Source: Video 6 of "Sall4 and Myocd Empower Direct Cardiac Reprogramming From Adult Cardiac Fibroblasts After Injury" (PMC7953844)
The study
The authors isolate cardiac fibroblasts from the infarcted tissue of adult mice (MICFs), deliver transcription factors with doxycycline-inducible lentiviruses, and test whether the cells take on features of cardiomyocytes.

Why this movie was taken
It is a functional test of MICF cultures 28 days after transduction with five factors, Gata4, Mef2c, Tbx5, Myocd and Sall4 (GMTMS). The living cells were loaded with the calcium dye Fluo-4 AM (2 µM, 30 min; green, brighter when intracellular calcium rises), washed for 30 min and imaged on a two-photon microscope. Single green channel, one panel, 512 by 512 pixels, 200 frames. No clock, scale bar or labels are seen in the first and last frames; the frame interval and pixel size are not stated. No untreated control is shown in this file.

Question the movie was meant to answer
How does the calcium signal in these cells behave over time without any stated stimulation, and in which cells or regions?

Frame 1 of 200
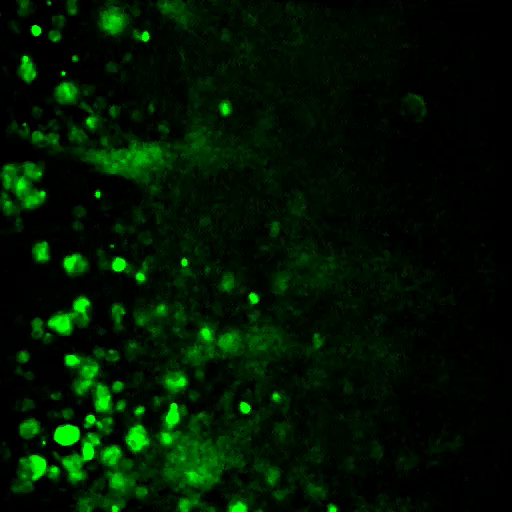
The culture holds fibroblasts from infarcted adult mouse heart, 28 days after receiving Gata4, Mef2c, Tbx5, Myocd and Sall4, which should push them toward a cardiomyocyte programme. Esterases inside living cells trap Fluo-4, so its signal follows free cytosolic calcium. In cardiomyocytes, calcium entering through L-type channels opens ryanodine receptors on the sarcoplasmic reticulum, flooding the whole cell; SERCA and sodium-calcium exchange then clear it, giving brief, repeated transients. Fibroblasts can also oscillate, usually more slowly through IP3-driven release, so spontaneous activity alone would not prove cardiac identity. The movie asks which cells, if any, cycle calcium unprompted.

At the start, the culture is mixed. Spread cells form a faint layer, including a tapered, elongated cell or group of cells and a broad patch among the crowded bodies, both moderately bright. Many compact, round bodies of very different sizes are much brighter, some saturated; these are probably rounded, stressed or dying cells and fragments, where thickness, concentrated dye or lost calcium control could each raise the signal. The darkest side of the field may reflect uneven focus or excitation rather than low calcium. One frame cannot separate resting calcium from a transient, so the spread cells' brightness is only a baseline for comparison.

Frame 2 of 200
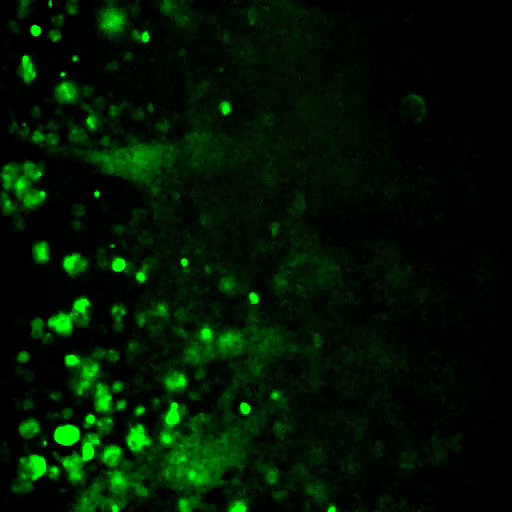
The culture has not shown a clear calcium transient across this single frame step, but its spread cells are not at a steady rest either. Fluo-4 falls by about 14% in the tapered cell or cell group, as if that cell were still clearing calcium from a rise before the recording began. The compact round bodies keep both their brightness and their positions, so this is not a change in laser power.

The broad spread patch among the crowded bodies moves the other way: its signal rises by about 10% and reaches further into the neighbouring thin layer. If that is real, calcium may be starting to rise there, through ryanodine or IP3 receptors, while the tapered cell is still recovering. Both changes are small, and the faint layer also flickers elsewhere, so I would not call this a release event yet. A true transient should strengthen over the whole cell and then decay, while the bright round bodies beside it stay steady.

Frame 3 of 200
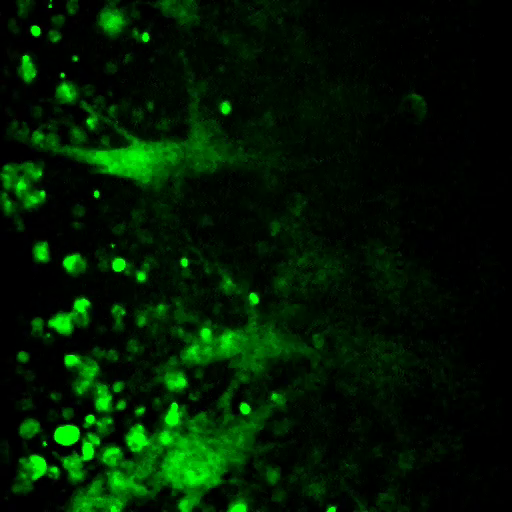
The spread cells have now fired a calcium transient, and several did so within the same frame step. Fluo-4 brightens through the tapered cell or cell group, the broad patch among the crowded bodies, the spread cell between them and a patch at the culture's upper edge. The compact round bodies barely change, which argues against a shift in laser power or focus and suggests they are not part of this response. Calcium also reaches the thin processes, revealing the branched, stellate outlines of cells that were nearly invisible at rest.

A rise this widespread fits regenerative release from internal stores, probably ryanodine receptors triggered by calcium entry, though IP3-driven release remains possible. Near-simultaneous firing of separated cells suggests electrical coupling, perhaps through connexin 43 gap junctions in the faint layer, but the unknown frame interval could hide a travelling wave. The hint in the broad patch one frame earlier may have been the start of this rise. Decay and repetition are still to be shown.

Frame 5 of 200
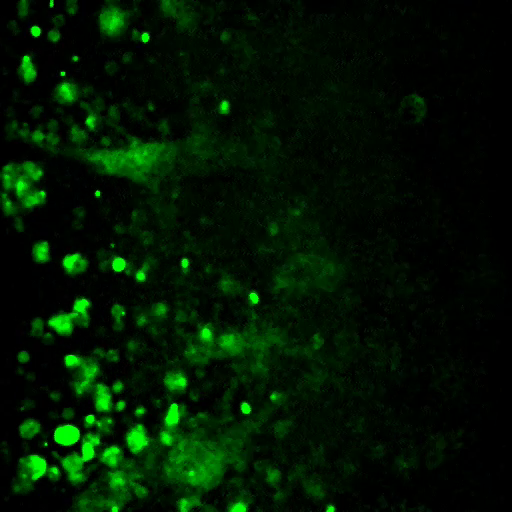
The spread cells are now clearing the calcium they released, so the rise at frame 3 was a true transient: it appeared within one frame step and fell over the next two. Fluo-4 fades together in the tapered cell or cell group, the broad patch and the stellate cell between them, while the compact round bodies stay bright, arguing against bleaching or focus drift. In cardiomyocytes, SERCA returns most calcium to the sarcoplasmic reticulum and sodium-calcium exchange exports the rest; both probably act here, though fibroblasts also have pumps that could do this.

The arms connecting the stellate cell toward the broad patch remain visible at frame 4 and are nearly lost by frame 5, probably because thin processes hold little dye and fall below detection first. The shared onset, rather than the shared decay, is what argues for coupling, since each cell's own pumps set how fast it recovers. A faint oval patch beyond the stellate cell did not rise at frame 3 and does not fade with its neighbours; it is probably a cell or out-of-focus layer that took no part in this transient. Repetition is still untested.

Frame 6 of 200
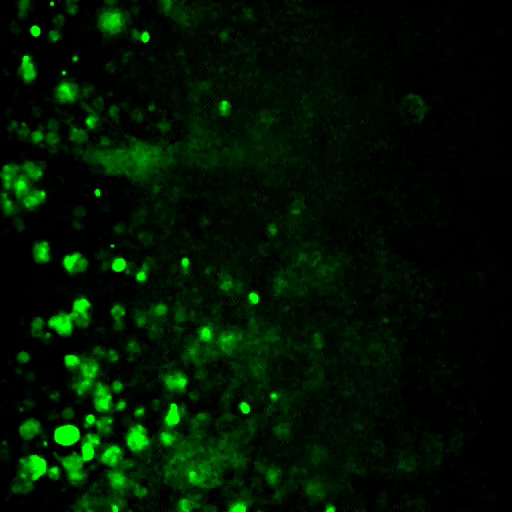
The spread cells are still clearing calcium, now late in the recovery of the first transient. Fluo-4 falls by a further quarter or so in the tapered cell or cell group, the broad patch and the stellate cell alike, and the tapered cell's thin tip drops out of view. The compact round bodies hold steady, so this is still removal of calcium by the spread cells.

The rise took about one frame step, whereas the fall has now lasted three. Such asymmetry is expected when open release channels empty a store quickly and pumps, probably SERCA with help from sodium-calcium exchange, work against the remaining calcium more slowly. It fits a cardiomyocyte-like transient but does not identify the channel, and Fluo-4's own calcium buffering can prolong the tail.

The faint oval patch beyond the stellate cell only flickers back to the level it had during the transient, so it gives no sign of a delayed response. No second release has begun.

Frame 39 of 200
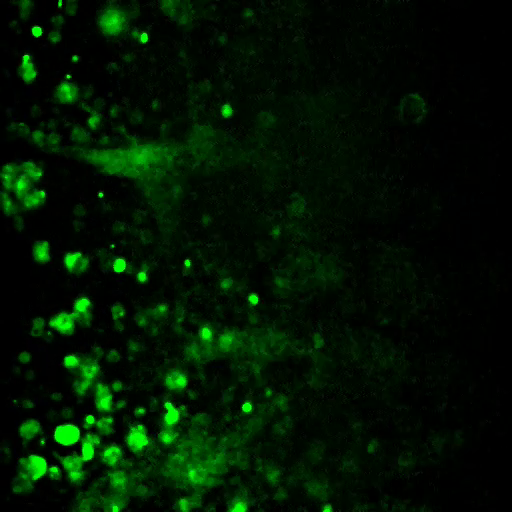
The spread cells are cycling calcium repeatedly, which settles the question of repetition: the first transient was not a one-off discharge. Eight transients run from frame 3 to frame 37, one every four to six frames. The tapered cell or cell group, stellate cell and broad patch fire together each time, light up out to their processes, and clear much of that calcium by frame 39. The stores are evidently being refilled, probably by SERCA. The broad patch brightens slightly at frame 36 while the tapered cell is still dimming, a small hint that activity may start there.

A second kind of calcium signal appears beside this rhythm. A faint, downward-tapering cell or branch below the tapered group doubles its signal by frame 33 and stays raised through frame 39, while its neighbours complete a whole cycle. Such a slow plateau suggests a separate cell, perhaps a fibroblast releasing calcium through IP3 receptors, though this movie cannot name the channel.

The compact round bodies remain outside both. Repeated firing in register favours a coupled network over independent oscillators, but without pharmacology or a control it does not prove cardiac identity. No contraction is evident.

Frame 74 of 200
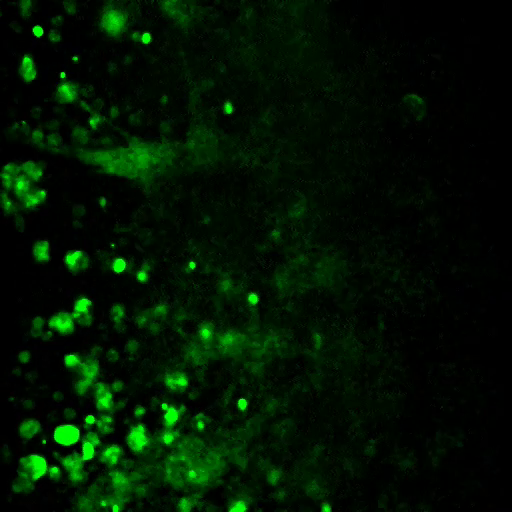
The spread cells are still cycling calcium together, with no sign of store exhaustion or a breakdown in coupling. The tapered cell or cell group, the stellate cell and the broad patch sit near their low point at frame 71, all jump at frame 72, then clear through frame 74. Peaks from frame 37 to frame 72 come every four or five frames, averaging about 4.4, so reuptake, probably by SERCA, is keeping pace with release. A lead by the stellate cell and broad patch is not clear here, so a pacemaker site there remains unproven.

The slow signal below the tapered group has ended. Its faint branch faded to background by about frame 43, roughly ten frames after it rose, and stays dark through the following transients, including the new peak. One plateau outlasting two of its neighbours' cycles fits a separate thin cell with its own, less frequent calcium release, perhaps IP3-driven; a small focus change is less likely, because the neighbouring cells kept their outlines. The other spread cells keep their rhythm without it, so it is not essential to their synchrony.

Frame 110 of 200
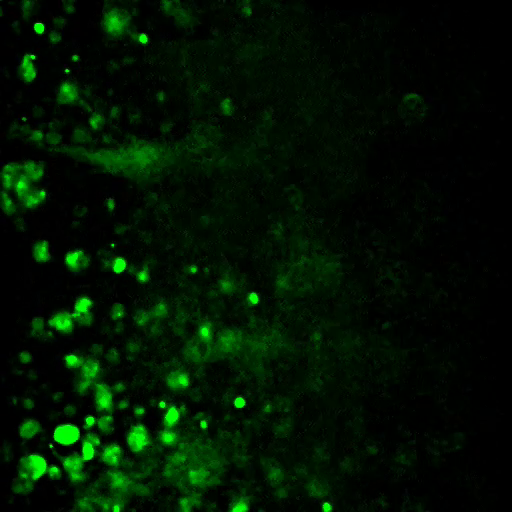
The spread cells keep the same shared calcium rhythm, and their stores still refill between releases. They pass a low point at frame 106, peak around frames 107 and 108, and are still clearing at frame 110. The interval's cycles last four or five frames, averaging about 4.5. Each transient keeps its abrupt rise and slower decline. Peak signal in the broad patch is lower than at the start, but its lows and several compact bodies have dimmed too, so gradual dye loss or bleaching is likelier than failing release.

The order of firing is suggestive in this cycle. The broad patch is already at its peak at frame 107, when the tapered and stellate cells are only partly risen; both peak at frame 108. This could reflect activity spreading from the broad patch through coupled cells. However, if the laser scans toward the broad patch, a simultaneous rise partway through a frame would look the same.

The branch lost by frame 74 stays silent, although a different fine process rising from the stellate cell keeps lighting with it. The compact bodies remain outside the rhythm; a few small ones have shifted slightly, so they are probably loosely attached.

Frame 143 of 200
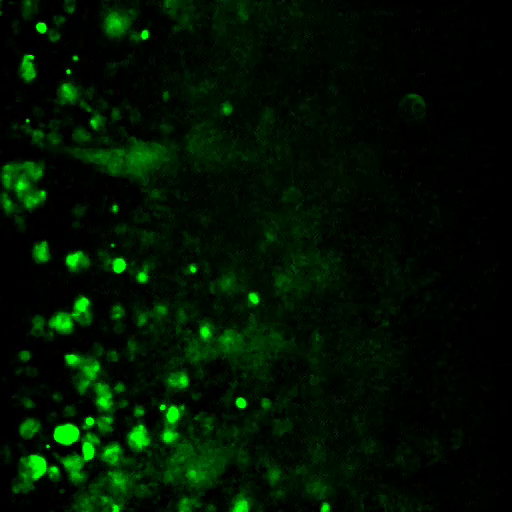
The spread cells are still running the same shared calcium cycle, so release, reuptake and coupling have held through most of the recording. Seven cycles fill the 33 frames from the peak at frame 108 to the one at frame 141, about 4.7 frames each. In the latest, the cells sit near their low point at frame 139, rise at frame 140 and have cleared most of that calcium by frame 143. The broad patch is already near its peak at frame 140, whereas the tapered and stellate cells strengthen further at frame 141, although scan timing could still produce this order.

The slow branch below the tapered group has fired again. Its signal rises at frame 121, stays up through about frame 128 and then fades, bridging the low points of its neighbours' cycles. A second plateau of similar length supports a separate, slowly cycling cell, perhaps driven by IP3 receptors, rather than a lost process. It is dark again at frames 140 and 141, when a thinner, oblique process lights and fades with the rhythm. That process belongs to the stellate cell and shares its fast transients.

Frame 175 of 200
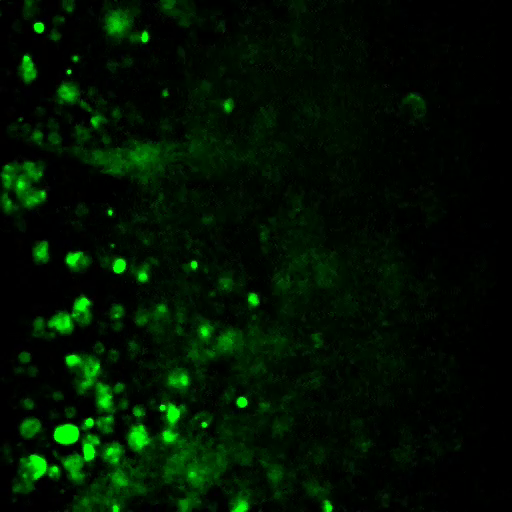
The spread cells still release and reclaim calcium together, so neither store refilling nor coupling has visibly failed. They are low at frame 171, peak at frames 172 and 173, and are near their next low at frame 175; the interval's cycles last four to six frames. Peaks are somewhat lower than at the start, but signal still roughly doubles at each transient, which argues against store depletion or calcium overload and points to slow dye loss.

The broad patch is brightest at frame 172, while the stellate cell and the main body of the tapered group gain further at frame 173. The tapered group's blunt end is already near its peak at frame 172 and falls faster afterwards. Because blunt end and body lie side by side, scanning would explain this poorly; quicker release and clearance in the blunt end, probably a separate cell, fits better than a long delay between them.

A fine process on the tapered group's side nearest the round bodies lights with it. The slow branch below the group rose a third time, more weakly, from about frame 162 and is fading by frame 172, again out of step with the rhythm. The compact bodies stay outside it.

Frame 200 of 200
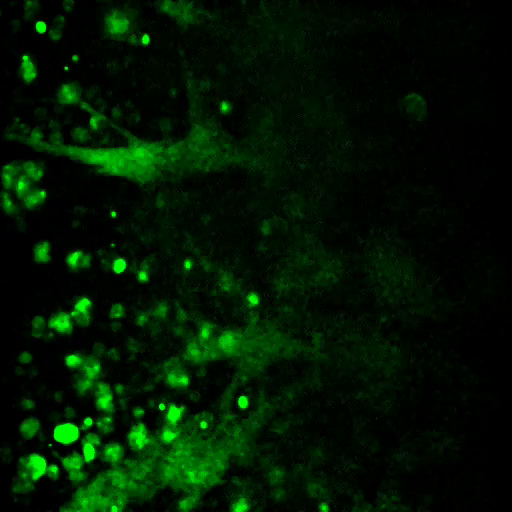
The spread cells end the recording still firing together: high points at frames 196 and 200 bracket a full cycle of release and clearance. At frame 200, Fluo-4 fills the tapered cell or cell group to its tip and side processes, and the arm between the stellate cell and broad patch. Fainter cells beyond the stellate cell brighten as well, so the synchronous layer extends past the obvious cells. The slow branch is quiet, and the compact bodies remain outside the rhythm.

The broad patch is well into its rise at frame 195, when the tapered body has barely begun, and it rises at frame 199 while the tapered body is still falling; at frame 197 it has dimmed more. In most earlier cycles, however, the two started within the same frame step, and the patch also recovers sooner. Spread from a pacemaker-like region, probably through gap junctions, remains possible, but faster kinetics there and scan timing explain much of the difference.

The culture therefore sustains spontaneous, synchronous, regenerative calcium cycling, consistent with acquired cardiomyocyte-like handling. Without a control, pharmacology or visible contraction, it cannot prove cardiac identity; without a frame interval, it gives no true rate.

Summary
Spread cells in this day-28 GMTMS culture repeatedly raise and clear cytosolic calcium. The first transient rose at frame 3 and was still decaying at frame 6. The tapered cell or group, stellate cell and broad patch then fired together for 44 transients, four to six frames apart and averaging about 4.6. Fainter cells beyond the stellate cell and at the upper edge share the rhythm. Each transient still roughly doubles the signal at the end, although peaks decline by about 10 to 25%, most in the broad patch; several compact bodies also dim, so slow dye loss or bleaching probably contributes. The fast rise and slower fall suggest regenerative store release, probably through ryanodine receptors triggered by calcium entry, then clearance by SERCA and sodium-calcium exchange. Shared timing suggests electrical coupling, probably through gap junctions. Compact round bodies stay outside the rhythm and are probably stressed or dying cells. A faint branch below the tapered group follows a different, slow programme: three calcium plateaus at about frames 33–42, 121–129 and 162–172, unrelated to the beat.

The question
The movie clearly answers how calcium behaves: without stated stimulation, spread cells produce repeated, synchronous, whole-cell transients throughout the recording. Frames 3–6 show one rise and fall, frames 37–39 show recurrence, and frames 196–200 bracket one cycle. The signal pulses in the tapered cell or group, stellate cell, broad patch and their processes, in an upper-edge patch and in faint outer cells; compact bodies stay steady on this time scale, and the branch below the tapered group rises only slowly and rarely. It answers only partly whether these are cardiomyocyte-like cells. The pattern is consistent with that, but this file has no control, pharmacology or identity marker, and without a frame interval no true rate.

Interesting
First, the slow branch suggests that two calcium programmes coexist side by side. Its plateaus last about ten frames, span two or more beats and recur irregularly, which would fit an unconverted or partly converted fibroblast using IP3-driven release without strong coupling to the beating cells. I am fairly confident that it is a separate signal, much less so about its mechanism. An IP3-receptor blocker, a ryanodine-receptor blocker and cell-identity staining of the same field would test it.

Second, the broad patch sometimes leads: it starts before the tapered cell in 7 of the 44 cycles and never clearly after it, and it peaks first in 16. The average lead is only about a fifth of a frame at the upstroke, whereas the patch recovers more than half a frame sooner, so different kinetics explain much of the apparent order and scan timing could explain the rest. Confidence in a pacemaker there is low. Faster imaging with reversed scan direction, plus a gap-junction blocker, would test it.

Third, calcium cycles without contraction that the eye can see. A few calcium-silent bodies shift in time with the beat by far less than their own size, which could be a tiny tug or an image-compression effect. A review of this factor set reports many beating cells by day 28 (PMC11817359), so this field may beat weakly; alternatively, calcium handling may precede contraction, as in the early mouse heart, where unsynchronised oscillations appear before beating (PMC5059139). Confidence is low. Fast brightfield or traction-force imaging, then α-actinin staining of the same cells, would decide.

